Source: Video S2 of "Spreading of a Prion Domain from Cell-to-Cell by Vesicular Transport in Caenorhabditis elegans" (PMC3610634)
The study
The authors make transgenic worms that express NM, the prion domain of the yeast cytosolic protein Sup35, and ask how it behaves and what it does in a living animal. They compare three versions that differ in the number of oligopeptide repeats: normal (NM), most repeats deleted (RΔ2-5) and repeats extended (R2E2).

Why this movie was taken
It is part of a set of three plate recordings, one per version; this one is the normal-length domain, NMm::YFP. NM is fused to YFP and made only in body wall muscle (unc-54 promoter). The grey image is a light-microscope view without fluorescence, so YFP is not visible. Twenty L1 larvae were placed on a fresh plate seeded with OP50 bacteria and grown for four days at 20°C before filming. In that time wild-type larvae become adults and have progeny. Single panel, 30 s in total at about 2 frames per second; no scale bar or clock.

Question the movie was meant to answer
After four days, how do worms expressing NM in muscle move, and what sizes and numbers of animals are seen?

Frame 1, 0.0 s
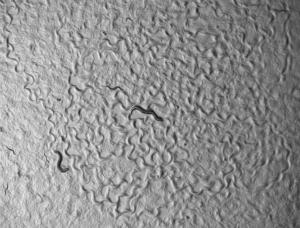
Body wall muscle moves this worm: four longitudinal bands of muscle cells contract alternately on the dorsal and ventral sides under motor neuron control, and because the worm lies on its side, the bends travel along the body and push it forward over the agar. Here those same cells make NM::YFP, the yeast prion domain. The test is whether this aggregation-prone protein, at its normal repeat number, impairs muscle, growth or reproduction. Because expression is confined to muscle, any delay in growth or loss of brood would have to arise indirectly, for example through poor foraging or egg laying, or through stress spreading to other tissues.

After four days, only two animals in this field are large, one bent in a shallow wave near the centre and a shorter one curved to its lower left. Up to five thin worm-like forms share the lawn: one near the left margin, one close beside the lower-left animal, one at the lower-left edge, one above the central worm and one near the far upper-right edge. They are probably young larvae, either progeny or delayed founders. The central worm is only about three times, and the lower-left one about twice, as long as the thinnest. If those are newly hatched, the large pair are more likely late larvae or small young adults than full-grown adults, though there is no scale bar. Sinuous tracks show that worms have crawled widely here, but not how well they move now.

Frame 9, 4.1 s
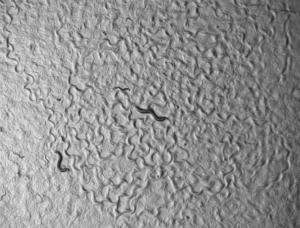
Body wall muscle making NM::YFP still drives coordinated crawling. The central large worm advances by roughly a sixth of its body length in 4 s, its rear withdrawing from a bend while the body follows the leading end along a sinuous path. This is what forward propulsion by alternating dorsal and ventral contraction should look like. The slow pace is compatible with feeding on a lawn, so it does not by itself indicate weak muscle.

The large worm to its lower left stays almost in place. It may be dwelling on food, as wild-type worms often do, or it may be impaired; a few seconds cannot decide.

All five thin forms move, so all are live worms. The one near the left margin travels most of a body length and the one at the lower-left edge more than half, already reaching the edge of the field. The two longer ones, above the central worm and near the upper-right edge, gain a quarter to a third or more of their length, but the one beside the lower-left animal barely creeps. Several small worms alongside large ones make progeny more likely, although delayed founders remain possible.

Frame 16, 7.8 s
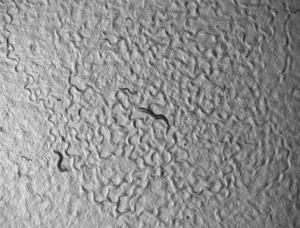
The body wall muscle of the central worm propagates a new bend. Its leading end turns sharply to one side from about 5 s and pushes on by roughly a sixth of a body length, while the deeper mid-body bend flattens and the rear follows by less. Part of the leading end's advance therefore comes from straightening. Successive muscle segments evidently still contract and relax in sequence, though slowly.

The large worm to its lower left is not immobile: after about 6.7 s its lower end draws in and its upper end bends outward. This small shift favours a pause on food over paralysis, but does not rule out weakness. Head and tail cannot be told apart, so it could be starting forward or reversing.

The small worms keep undulating. The one above the central worm advances more than a third of its length, and the one near the left margin most of a body length; those at the lower-left and upper-right edges are partly out of view as they crawl off the field. Any NM these small animals carry is therefore not stopping locomotion at this stage, although their YFP cannot be checked here.

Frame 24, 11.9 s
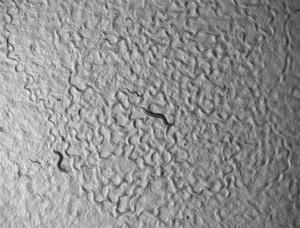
The muscle near the leading end of the central worm switches sides. That end keeps pointing down its earlier bend until about 10.3 s, then by 11.4 to 11.9 s it swings the opposite way, starting a new bend. Alternation between dorsal and ventral muscle is therefore working in this animal. The rear advances only about an eighth of a body length, so slow progress reflects a slow bending rhythm more than a failure to bend; food-slowed crawling or mild muscle weakness could each account for this.

The large worm to the lower left stays in place while its lower end, drawn in earlier, extends outward again. This is probably local probing during a pause, although weak propulsion remains possible.

The small worm near the left margin again travels most of a body length, and the one above the central worm about a third. Both therefore out-pace the central adult or late larva for their size, as expected if their muscle is functional.

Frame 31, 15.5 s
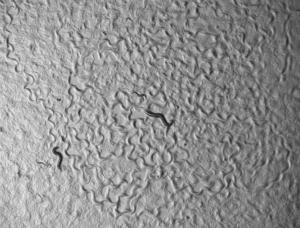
The large worm to the lower left breaks its pause with a short forward shift. Its upper end pushes outward and curls into a tight hook, mostly between 12.9 and 15 s, while the lower end straightens and is drawn up behind it. The whole body shifts by perhaps a seventh of its length, so its muscle can generate some propulsion as well as local bends. This favours dwelling and argues against paralysis, although mild weakness remains possible. The upper end now leads, but whether it is the head cannot be resolved.

The central worm meanwhile nearly stalls. Its rear gains less than a tenth of a body length, and its leading end only deepens the hook it made at about 11.5 s. The two large animals thus alternate between slow travel and near-rest, as feeding worms often do on a lawn.

The small worm near the left margin again advances most of its length, and from about 14 s its leading end meets the slower small worm beside the large one. The one above the central worm covers about a third of its length. Their undulation remains sustained.

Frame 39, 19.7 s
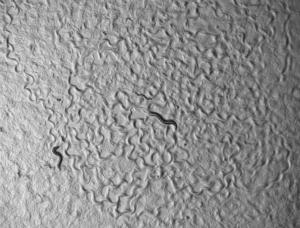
The central worm's muscle reverses the bend near its leading end a second time, so dorsal and ventral contraction really do alternate. The end first straightens outward by about 17 s, then curls to the opposite side from 17.6 s. The previous swing was at about 11.5 s, so this end takes roughly 6 s between switches. That is slow, but the interval includes the near-stall. The rear follows by only about a tenth of a body length, compatible with feeding-related slowing or mild weakness.

The large worm to the lower left keeps its hooked posture and makes almost no headway, its lower end now drawn out straight to a fine point. Its muscle holds a strong bend but is not sending waves along the body, so dwelling remains probable but unproven.

The small worm above the central animal undulates forward by about a quarter of its length, slower than before. The small worm from the left margin overlaps the one beside the lower-left animal, and the two can no longer be followed separately.

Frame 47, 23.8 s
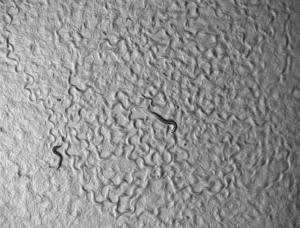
The central worm's body wall muscle deepens the bend at its leading end instead of driving the body far forward. That end curls back gradually, from pointing along the new bend at 19.7 s to lying folded beneath the body by 23.8 s, while the rear half straightens and hardly advances. Muscle on one side near that end can therefore hold and build a strong contraction over about 4 s. The slow net travel probably reflects how rarely the worm passes a bend backward, perhaps because it is feeding, although mild weakness is not excluded.

The small worm above crawls nearly half its length and turns toward the central animal's rear, passing close to it. The dark line between them is an older groove in the lawn, so the rear shows no reversal.

The large worm to the lower left lengthens the upper limb of its hook until about 21.7 s as its lower end is drawn up slightly, creeping perhaps a tenth of a body length, and then stops. A thin line that reaches its lower end from about 20.7 s is probably one of the two small worms seen beside it, but I cannot tell which.

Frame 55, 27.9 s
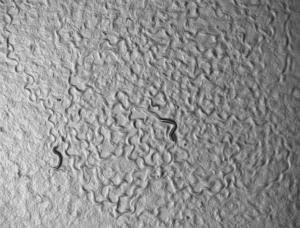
The central worm's body wall muscle now drives its fastest forward run so far. The animal advances by about a quarter of its body length as its leading end, curled back at 23.8 s, extends along a new heading from about 25 s and by 27.4 s tips toward the opposite side, starting another bend. The sharp bend stays almost fixed on the agar while the body slides through it, so it shifts from near the leading end toward mid-body. Contraction is therefore being passed backward along the muscle bands, and the rear follows, leaving a groove. The earlier slowness looks more like modulated, probably food-related behaviour than a fixed limit on muscle, though mild weakness remains possible.

The small worm keeps undulating, gains nearly half its length and turns away from the central animal's rear.

The large worm to the lower left pulls its upper end back by about a sixth of a body length, mostly by 26 s, and relaxes its hook into a C shape. This withdrawal undoes much of its earlier creep. In other work, dwelling wild-type worms move slowly and reverse often (PMC3610905), so the back-and-forth suits dwelling. The small worms beside its lower end cannot be followed separately.

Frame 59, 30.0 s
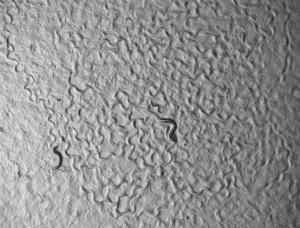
The central worm ends its run and returns to near-rest: its rear and sharp mid-body bend hold their place, and only the leading end shifts slightly, by much less than in the previous run. Its body wall muscle is probably holding posture, with slight bending near that end, rather than sending a full wave backward. Stopping so soon after a strong advance fits intermittent movement on food, although mild weakness remains possible.

The large worm to the lower left keeps its C shape without travelling, so sustained crawling was never shown for this animal. The small worm near the central animal keeps undulating and advances about a fifth of its length in these 2 s, a pace close to its earlier one, while the large worm beside it rests.

Over 30 s, normal-length NM has not abolished coordinated bending in the central animal, and two larger worms share the field with several small ones, which suggests growth and perhaps progeny. Whether growth, brood or speed is reduced cannot be judged from this field alone, without stages, whole-plate counts and a control.

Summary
Body wall muscle, here making NM::YFP, moves the worm by contracting alternately on its dorsal and ventral sides, so bends pass along the body and push against the agar. After four days, two larger animals share the field with five thin, small ones, two of which crawl out of view by about 16 s.

The central worm crawls slowly at first, bends its leading end sharply to one side by 7.8 s, switches sides at about 11.5 and 17.6 s, and nearly stalls around 15.5 s. It curls back gradually until 23.8 s, makes its fastest run by 27.9 s as its body slides through that bend, and rests by 30.0 s. Its net advance is roughly 0.7 of a body length.

The lower-left worm reshapes from a curve to a hook (15.5 s), creeps forward until 21.7 s, then draws back into a C (27.9 s). Most small worms undulate persistently; one covers nearly three of its own lengths by 15.5 s. Stop-and-go crawling is common in wild-type worms on food, but weakness remains possible.

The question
NM-expressing animals are not generally paralysed: the central worm bends alternately and advances (7.8, 11.9, 19.7 and 27.9 s), and small worms crawl (0.0 to 30.0 s). The lower-left worm bends but never shows sustained crawling.

The study's companion recordings place NM between the other versions. The RΔ2-5 field holds several dozen animals that sweep about half of it in 30 s, against about 1% here, and its largest adult is about 1.5 times as long and twice as wide as the central worm. The R2E2 field has very few worms, nearly immobile, and fewer tracks. The smallest animals look alike in the NM and RΔ2-5 movies, so magnification is probably the same. NM animals thus probably grow more slowly, leave fewer progeny and crawl less than RΔ2-5 animals, without the near-paralysis of R2E2. A review reports that RΔ2-5 does not tend to aggregate, while NM and especially R2E2 are toxic (PMC7464663). One field per version, without fluorescence or scale, cannot quantify these effects or exclude crowding or field choice.

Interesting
1. The larger animals differ: the lower-left worm is about two-thirds as long as the central one (0.0 s), which is itself only about two-thirds as long as the largest RΔ2-5 adult. Growth may be delayed unevenly, perhaps because NM burden varies. The size differences are fairly sure; their cause is not. Track individually housed L1s, measuring length, stage and YFP aggregates.

2. The small worm near the left margin moves faster than the central worm even in absolute distance (0.0 to 15.5 s), while the small one beside the lower-left animal barely creeps. Younger muscle may carry less aggregate, or the slow animals may be feeding. The differences are clear for these animals, but the interpretation is a guess. Compare speeds by stage, on and off food, with non-transgenic controls.

3. The central worm alternates near-rest with a run, while the lower-left one creeps forward and back (15.5 to 27.9 s). Dwelling or weak muscle could each explain this. The run shows that the central worm can propagate bends, yet the largest RΔ2-5 adult covers about a quarter of its length in under 2 s, where the central worm's best run takes about 4 s. I therefore favour dwelling with some muscle impairment, at low confidence. Record for longer, touch the worms to provoke escape, and count thrashing in liquid, alongside YFP-only controls.

